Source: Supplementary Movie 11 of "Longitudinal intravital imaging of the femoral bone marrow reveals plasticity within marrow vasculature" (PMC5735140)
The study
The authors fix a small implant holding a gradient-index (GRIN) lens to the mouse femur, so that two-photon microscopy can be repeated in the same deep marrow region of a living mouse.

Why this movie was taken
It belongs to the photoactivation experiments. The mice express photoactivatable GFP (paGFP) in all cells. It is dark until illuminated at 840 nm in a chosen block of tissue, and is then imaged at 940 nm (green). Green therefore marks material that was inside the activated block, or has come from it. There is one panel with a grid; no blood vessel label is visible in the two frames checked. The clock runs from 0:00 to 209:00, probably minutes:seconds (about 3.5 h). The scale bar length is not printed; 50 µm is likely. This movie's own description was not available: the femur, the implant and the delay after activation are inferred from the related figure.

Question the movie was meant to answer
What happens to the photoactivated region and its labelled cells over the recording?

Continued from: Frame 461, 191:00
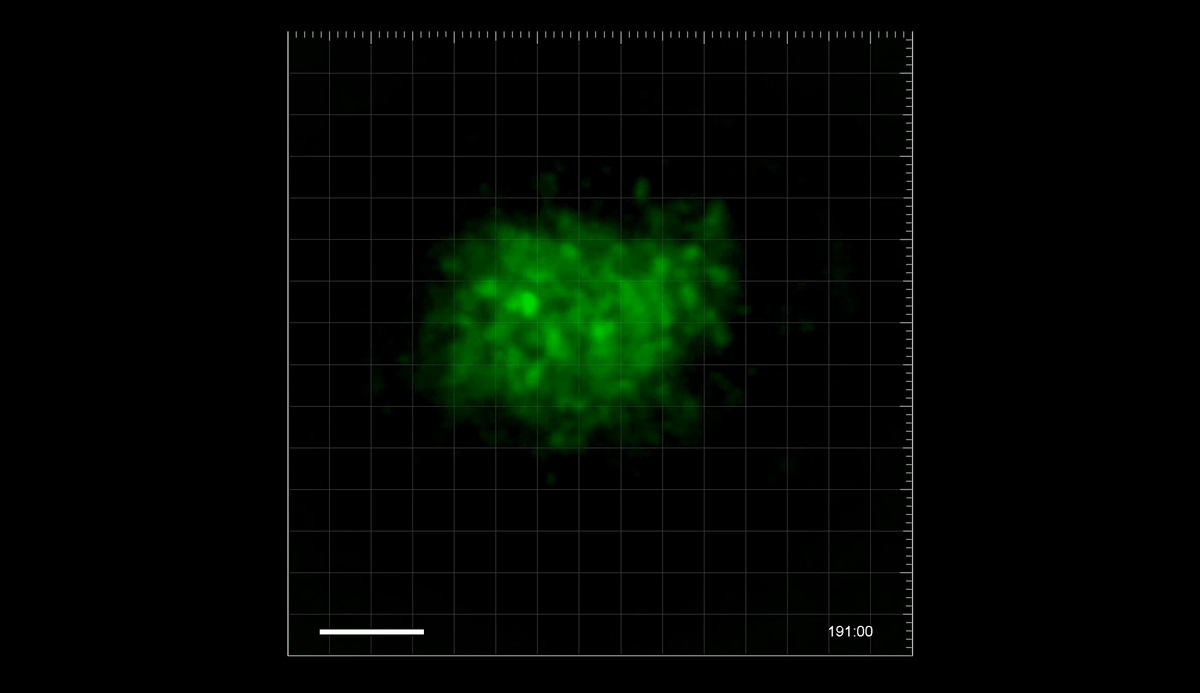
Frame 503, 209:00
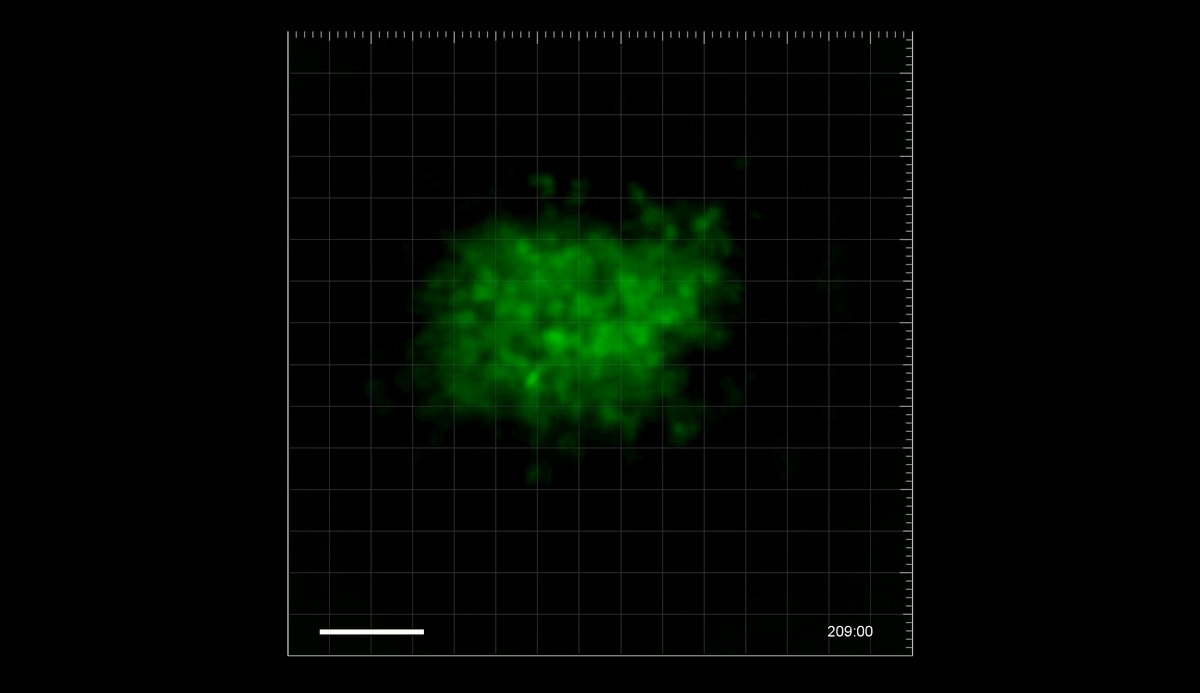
By the end of the recording, the labelled marrow cells have loosened at the edges but still occupy nearly their original neighbourhood, so 3.5 hours of local turnover have produced little visible net dispersal. Above the block, the explorer seen at 191:00 stays within about 3 µm and dims, while two other bodies persist along that border. At the lower right, a labelled group holds position from 197:00 as the gap separating it from the block deepens, which suits selective thinning around sedentary cells better than drift.

Inside, the cell left of centre called sedentary earlier keeps its place only until 197:00, then gives way to a strip and fragments. A lower-left spot remains within a few micrometres throughout. A cell-sized dark gap beside it fills by 200:00, perhaps as an unlabelled cell leaves or labelled cells change depth. In the upper-right corner, a bright cell sits at the block's edge until 200:00, then moves steadily into the cleft, covering about 13 µm by 203:00, and pauses there until about 207:00. Seen at every minute, this is a leukocyte-like crawl of about 4 µm per minute out of dense tissue, though not toward open marrow far from the block.

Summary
Bone marrow packs sedentary and motile blood-forming cells among stroma and sinusoids. Activating paGFP in one block tags residents by position, so their later spread reports exchange with neighbouring tissue. At 0:00, labelled cells fill a compact, sharp-edged neighbourhood of about 150 by 100 µm, sparse at its lower-right corner. Through 57:00 they mainly rearrange inside it: the fine pattern correlates at about 0.7 after one minute, 0.4 after ten and 0.2 after an hour, while some cell-sized spots stay put for half an hour. The sparse corner partly fills.

From about 70:00 the edge loosens, with an upper-right lobe and uneven mixing at the lower right. The change at 120:00 happens within one minute and is probably a restart of the recording. Supplementary Movie 10 shows the same block from that minute with vessels labelled. Afterwards single cells leave the edge. One comes free at 142:00–146:00, waits beside a vessel, steps onto it by 162:00 and is gone by 169:00. At 209:00 the neighbourhood is still coherent but ragged. The block moved about 20 µm leftward overall, mostly drift: vessels and block shift together by about 4 µm after 120:00, and once the shift is removed the main borders stay within about 6 µm of where they began.

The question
The labelled population largely stays together for 3.5 hours, reorganizes internally and mixes modestly at its edges. The frames at 0:00 and 57:00 show a largely intact block; 100:00 shows the lobe and ragged corner; 146:00 to 164:00 show one cell leaving for a vessel; 209:00 shows separate bodies near the border. No mass exodus is visible in this plane.

Most individual fates remain unclear because crowding prevents secure tracking inside. The activated layer was about 9 µm deep, so cells can vanish by changing depth, and the change at 120:00 makes earlier and later outside bodies hard to compare. This movie has no vessel label of its own. With the companion recording, one probable entry into a sinusoid can be followed, but whether the cell was in the lumen or wall, its type, and whether unlabelled cells replaced it are not shown.

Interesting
1. Labelled cells at the upper-right edge extend into a cleft of marrow between two sinusoids, seen when the vessels of Supplementary Movie 10 are overlaid. Sinusoids may therefore channel local mixing. Confidence is moderate for the position and low for the cause. Repeating this with vessel and bone labels in three dimensions would test it.

2. Cells alternate waiting with stepping. Some spots hold position for 28 to 35 minutes; an edge cell crawls about 13 µm in three minutes after 200:00; the departing cell creeps for 15 minutes, then moves about 12 µm in one. Retention through CXCR4 and exit promoted by S1P, known for immature B cells (PMC2823786), could produce this. Confidence is moderate for the movements and low for the mechanism. Sparse activation with lineage markers, faster volumetric imaging and CXCR4 or S1P1 blockade would test it.

3. The curved strip and left-hand patches seen from 120:00 lie mostly over vessels and stay there while nearby bodies change. They could be perivascular macrophages, autofluorescent vessel-wall cells or long-lived labelled cells. The vessel dye leaking into the detection of paGFP is less likely, because bright vessel stretches carry almost no signal. Confidence is moderate that they are stationary and low on identity. Pre-activation volumes, spectral imaging and macrophage or stromal reporters would distinguish these.

